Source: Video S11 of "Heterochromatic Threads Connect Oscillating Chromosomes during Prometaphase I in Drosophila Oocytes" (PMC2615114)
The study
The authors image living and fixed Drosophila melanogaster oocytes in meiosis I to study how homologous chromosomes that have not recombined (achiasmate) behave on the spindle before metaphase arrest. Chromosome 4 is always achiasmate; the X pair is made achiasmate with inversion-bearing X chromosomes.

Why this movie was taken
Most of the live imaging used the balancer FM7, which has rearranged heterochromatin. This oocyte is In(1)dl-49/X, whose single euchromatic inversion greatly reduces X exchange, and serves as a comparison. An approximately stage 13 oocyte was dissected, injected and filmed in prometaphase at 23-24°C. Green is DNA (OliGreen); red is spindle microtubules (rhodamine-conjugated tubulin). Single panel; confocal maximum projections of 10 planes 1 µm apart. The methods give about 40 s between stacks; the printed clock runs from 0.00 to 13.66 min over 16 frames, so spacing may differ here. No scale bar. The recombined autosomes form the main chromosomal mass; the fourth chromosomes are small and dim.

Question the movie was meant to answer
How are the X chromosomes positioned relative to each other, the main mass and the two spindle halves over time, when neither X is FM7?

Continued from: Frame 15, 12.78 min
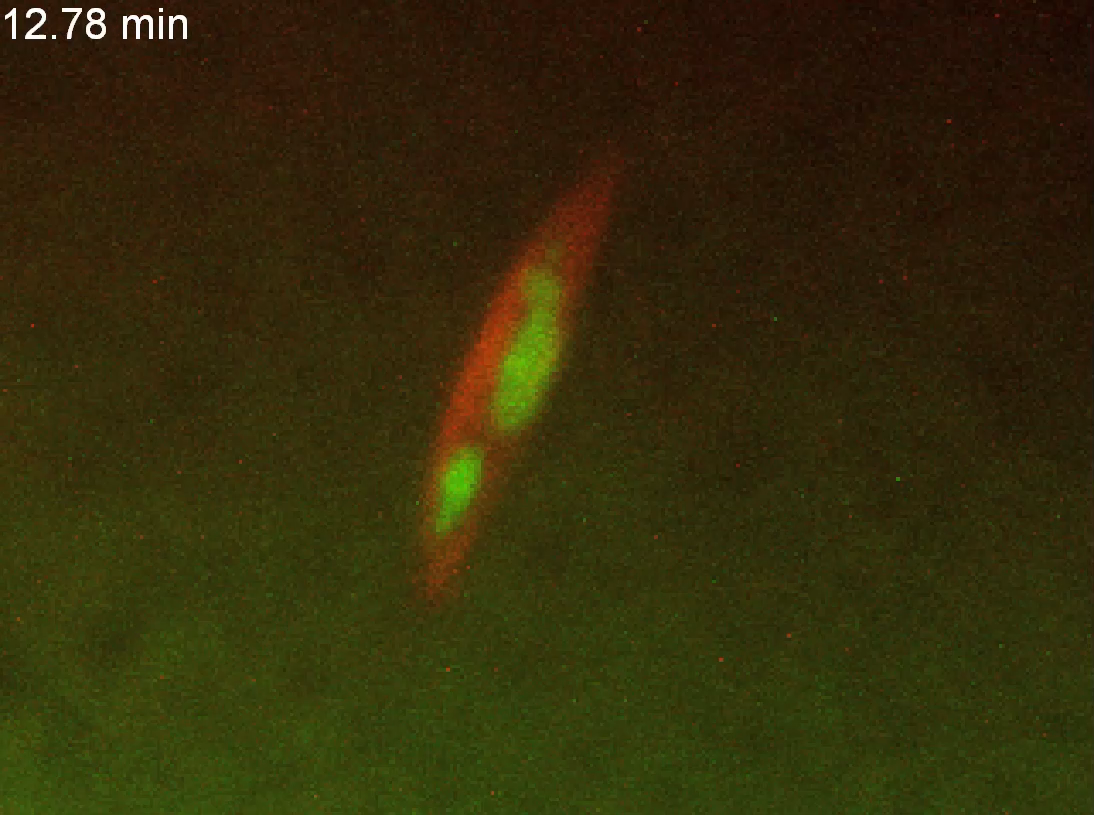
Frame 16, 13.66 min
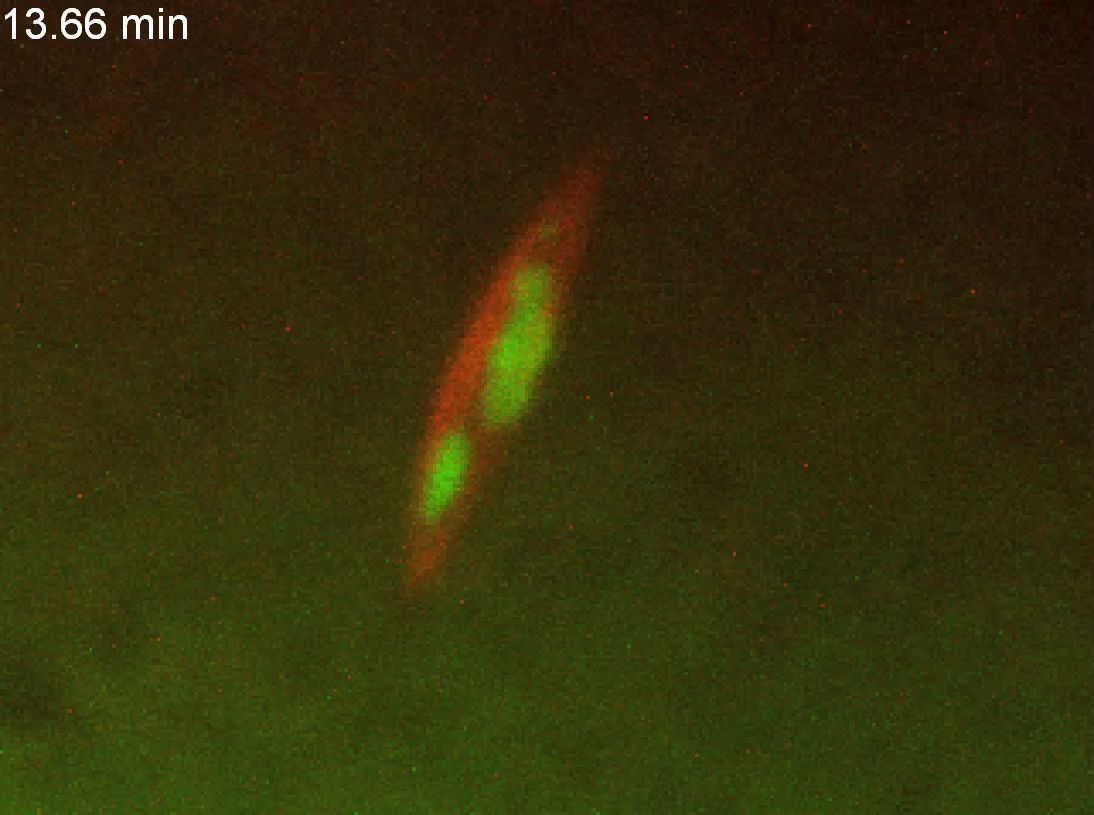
The two X chromosomes end the movie still together in one spindle half, with no sign that either is reorienting. Their single body keeps its distance from the autosomes and spindle length holds steady, so poleward pull and NOD's push on the arms still seem nearly balanced.

The clearer movement is in the other half, where a small, dim OliGreen spot now stands apart from the autosomal lobe and lies nearer its pole, having moved out by about 5% of the spindle's length while the lobe stayed put. Its size, dimness and independent movement make it probably a fourth chromosome, pulled poleward without a chiasma to restrain it. Its homolog is not resolved. The lobe stays broadly joined to the autosomes, favouring a chiasma-held bivalent.

If the identifications hold, these non-FM7 Xs began in opposite halves, one crossed the midzone along the spindle's outer edge, and the two then joined and moved as a unit. Their positions are therefore dynamic without FM7's heterochromatin. Whether they later biorient lies beyond this movie.

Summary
The oocyte builds a bipolar meiosis I spindle without centrosomes. Chiasmata keep recombined autosomes near mid-spindle, while achiasmate chromosomes depend on other forces, probably kinetochore pull, push by the chromokinesin-like NOD, and heterochromatic contact. At 0.00 min one probable X lay far out in one half and the other lay in the opposite half, close to the autosomes. By 1.76 min both had moved inward and the nearer X had closed against the autosomes. It then slid along the outer edge of the spindle, reached the midzone at about 3.51 min, stood free in its partner's half by 5.27 min, and ran into it by 7.03 min. From 8.79 min they formed one compact body, which moved poleward until 9.67 min, returned by 11.90 min, then stayed nearly still to 13.66 min. The autosomes kept their central place, although a lobe in the other half stretched and recoiled. Beyond that lobe a faint probable fourth chromosome, discernible from about 6 to 7 min, moved in toward the lobe and then out again at the end. The spindle shortened by about a fifth.

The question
The movie answers largely yes to movement. The X chromosomes hold no fixed place relative to each other, the autosomes or the spindle halves, even without FM7. The likeliest reading is that they began in opposite halves, one crossed the midzone between about 2.6 and 4.4 min, and both remained in one half, clear of the autosomes, from about 5.27 to 13.66 min. Once joined, they moved poleward and back as a unit. The identification rests on a continuous path along the outer edge from 1.76 min, and on the travelling body matching the outlying X in DNA signal; the joined body then holds about the signal of both. Before 1.76 min the nearer X overlaps an autosomal lobe, and nothing marks the X directly, so its starting place is probable rather than certain. The movie shows neither later biorientation nor a resolved thread, but threads are often too faint for a DNA dye (PMC3154956), so their absence here says little.

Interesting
1. The spindle shortens by about a fifth, mostly by 7 min, and then becomes less bowed without widening. In fixed and live comparisons, stage 14 spindles are shorter and wider than stage 13 ones (PMC6719438), so this could be part of that maturation. I am fairly sure of the shortening, though tilt could contribute. Three-dimensional length measurements through to arrest, with and without reduced MKlp1/Pavarotti, would test this.

2. One X travels steadily through the midzone, while its partner hardly moves relative to the autosomes, and the two then shift as one body. This could mean capture by the other pole followed by pairing, or a heterochromatic tether drawing one X to the other. I am fairly sure of the path, and have low confidence in true pairing, since the Xs may be stacked in depth. Live imaging of a labelled X heterochromatic repeat with a centromere marker would show whether centromeres or heterochromatin lead.

3. The lobe opposite the X body hangs on a thinning neck by 11.02 min, then draws back by 12.78 min, while the probable fourth chromosome beyond it moves in and out. This may be an autosomal bivalent stretching under fluctuating kinetochore tension. I am moderately sure of the movement, less of its identity. Labelled autosomal and fourth-chromosome centromeres, followed while kinetochore attachment is weakened, would test whether tension causes it.

